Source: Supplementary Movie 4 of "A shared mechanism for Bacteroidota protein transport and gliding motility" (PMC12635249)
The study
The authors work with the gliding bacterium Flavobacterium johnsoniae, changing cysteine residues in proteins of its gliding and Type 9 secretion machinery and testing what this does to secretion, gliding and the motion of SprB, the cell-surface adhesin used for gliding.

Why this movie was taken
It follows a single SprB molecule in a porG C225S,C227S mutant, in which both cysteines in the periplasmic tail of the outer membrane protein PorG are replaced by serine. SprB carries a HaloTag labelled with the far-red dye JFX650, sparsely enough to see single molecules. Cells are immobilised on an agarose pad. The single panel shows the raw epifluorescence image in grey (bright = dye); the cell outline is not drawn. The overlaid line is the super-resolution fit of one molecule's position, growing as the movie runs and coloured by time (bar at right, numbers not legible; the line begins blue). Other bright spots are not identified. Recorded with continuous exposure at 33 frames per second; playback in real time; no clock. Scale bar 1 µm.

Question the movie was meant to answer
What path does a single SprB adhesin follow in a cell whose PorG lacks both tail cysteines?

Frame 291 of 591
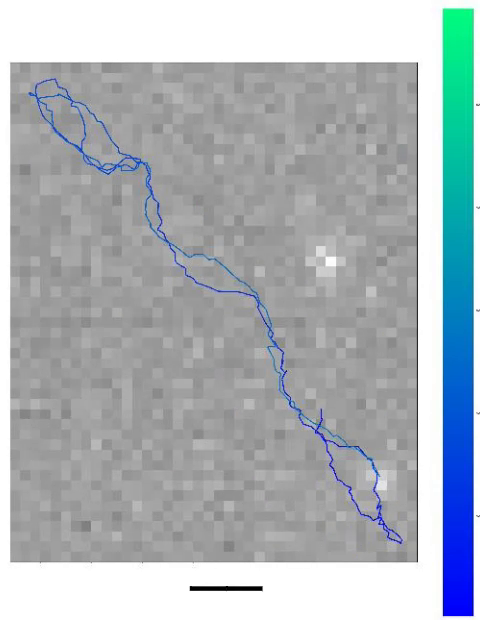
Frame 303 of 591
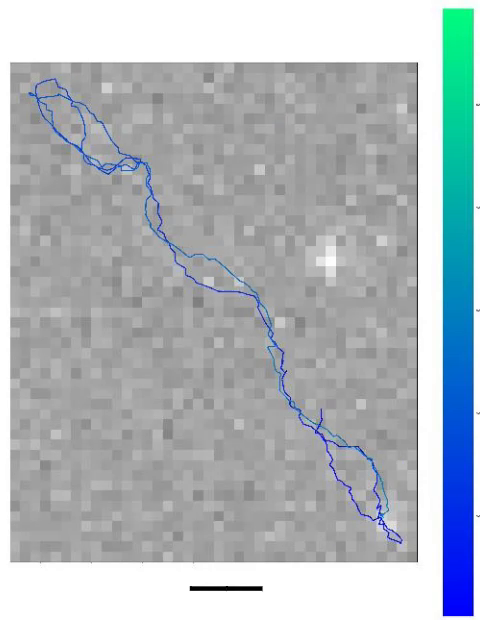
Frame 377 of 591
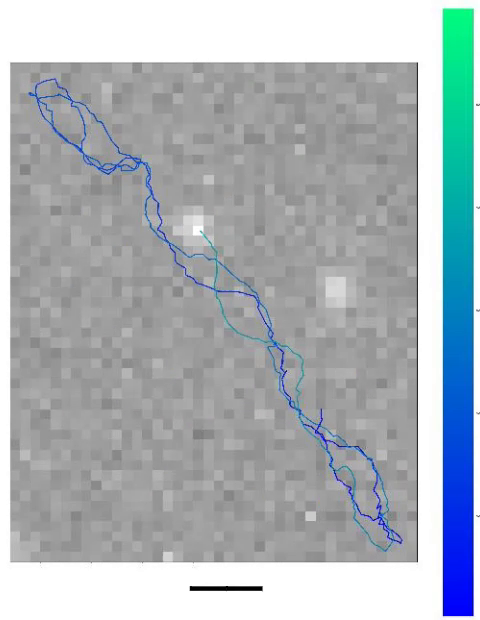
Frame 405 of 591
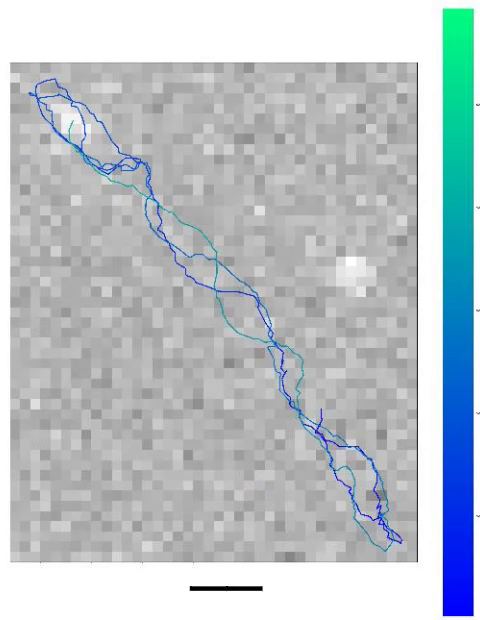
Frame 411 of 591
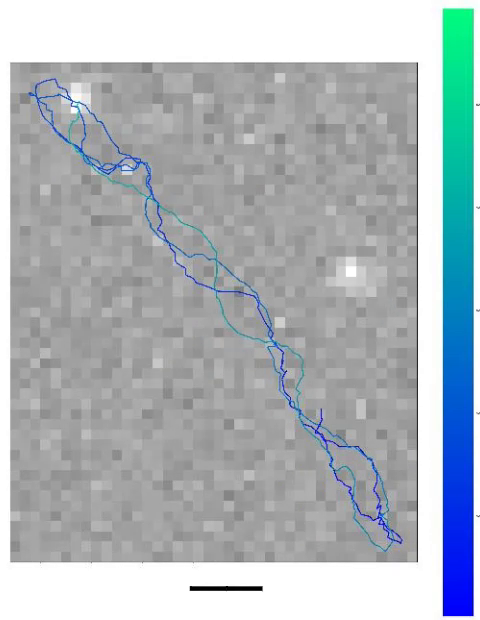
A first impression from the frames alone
The winding path shifts phase once, around the first-pole turn, and then appears to keep its new phase. From the frames, the early trips (about 85 to 137 and 220 to 291) share one set of mid-cell strands. After the turn near frame 308, SprB rounds the pole in the opposite apparent sense and weaves differently (about 345 to 390). The run at 574 to 581 then retraces that new course within about 0.1 µm, some 6 s later. Same-direction crossings are roughly 2.2 to 2.5 µm apart in both sets (my estimate), so the pitch looks similar and mainly the phase moves. One brief roll of the cell could do this. Yet the loop at the second pole looks much the same before and after, which a rigid roll should also have changed. A second parallel strand is therefore a real alternative.

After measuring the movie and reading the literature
Gliding adhesin's course varies between trips; cause unsettled
In one bacterium, one adhesin molecule follows different winding courses on different trips and later returns close to an earlier one, so its path does not simply shift once; whether it changes lanes or the cell rolls is not settled.

SprB is the adhesin that Flavobacterium johnsoniae carries along helical tracks. The first reader proposed that its winding path in this porG double-cysteine mutant shifted phase once, near the second first-pole turn, and stayed shifted, by a roll of the cell or a second parallel strand.

The tests that would decide this, a surface mark for roll and a 3D track, cannot be run on this movie. What can be measured is one molecule in one cell, five mid-cell passes.

Seen: the two first-pole turns have opposite projected sense. Pass 308-416 is out of register with the first (0.29 µm rms), and the run after 560 retraces it at s 4.3-5.5 to 0.048 µm, though a sliding test matches as well at 3-9% of offsets. Against the claim: pass 516-559, which the reader left out, is out of register with both (0.30 and 0.28 µm) and lies near the first trip (0.14 µm). The early trips separate by 0.27 µm in mid-cell. The phase difference between the first trip and 308-416 changes from 46 to 255 degrees along the cell. So "one step, then kept", taken over all passes, fails.

A gentler version survives in part. If each direction has its own strand, a single roll of about 110 degrees brings three later passes towards the earlier ones, but with a residual of 0.139 µm, against 0.033-0.090 for own-phase fits of three passes, and best steps of 115, 190 and 90 degrees. I first thought unchanged second-pole courses excluded a roll. They do not: 3 of 10 same-direction pairs across frame 308 agree within 0.10 µm, and the two best tolerate rolls of about 80 and 115 degrees. Nor is the reversal at frame 560 special: in 11 of 11 turns the courses in and out differ.

My preferred reading is several strands of different course (about 60%), ahead of one roll of a two-strand loop (about 22%). It gains from context: in Movie 1's wild-type segment 101 of 165 pass pairs in seven cells (61%) are far apart, mostly different molecules, and Figs 1e, 3e and 4h draw interleaved courses. Against it, the courses are not simply parallel. Strands are untested, and so is any role of PorG: the wild type is just as diverse.

The nearest paper opened, PMC9870892, already proposes multiple lanes with lane-switching U-turns. What is left as new is a pass-by-pass comparison in one cell.

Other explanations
1) One roll near frame 308 of a closed loop with one strand per direction: about 22%, not excluded. For: comparing same-direction passes, best constant steps are 115 and 190 degrees (up: 31-148 to 308-416, to 561-588) and 90 degrees (down: 222-306 to 516-559, rms 0.064); this makes 516-559 no longer an exception. Joint best is 110 degrees, rms 0.139 (worst 0.343). Against: that residual exceeds own-phase fits of the three fitted passes (0.033-0.090), and the step is not constant along the cell. My second-pole test is weak: the best down pair tolerates rolls up to about 80 degrees within 0.10 µm and the best up pair about 115. 2) Repeated or gradual roll: about 12%, untested, no fiducial. 3) One roll with every pass holding one phase, as literally claimed: about 2%; 308-416 to 516-559 needs 240 degrees and still leaves 0.169. 4) Tracking swap, drift or artefact: about 4%; steady signal-to-noise 13-17, second-pole ends at 582, 582, 579, 587 px.

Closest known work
PMC9870892 (opened by passages): F. johnsoniae SprB mid-cell U-turns (about 0.07 per min per SprB), overtaking, multi-rail structure, lane-switching model. Same: multiple lanes, U-turn with lane change. Differs: antibody-labelled gliding cells, no pass-to-pass phase of one molecule, no porG mutant. PMC8986121 (passages opened): closed helical SprB path, GldL on different trajectories; no phase. PMC13104615 (passages opened): review; nothing on lane choice. Nakane 2013 and Shrivastava 2016 were not returned by search, not opened. Left as new: only the pass-by-pass comparison of one molecule in one cell.

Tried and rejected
Line-tip tracking (fails where the line overlies itself; spot fits used). Out-of-memory grid call (redone in 7). My first argument that unchanged second-pole loops rule out a roll: withdrawn; it rested on 2 of 10 same-direction pairs, 3 of 10 agree within 0.10 µm, and the roll prediction tolerates 80-115 degrees. My argument that the frame-560 reversal shows lane choice: withdrawn, since all 11 turns do the same. Neighbouring spot as roll mark: off the cell and moving.

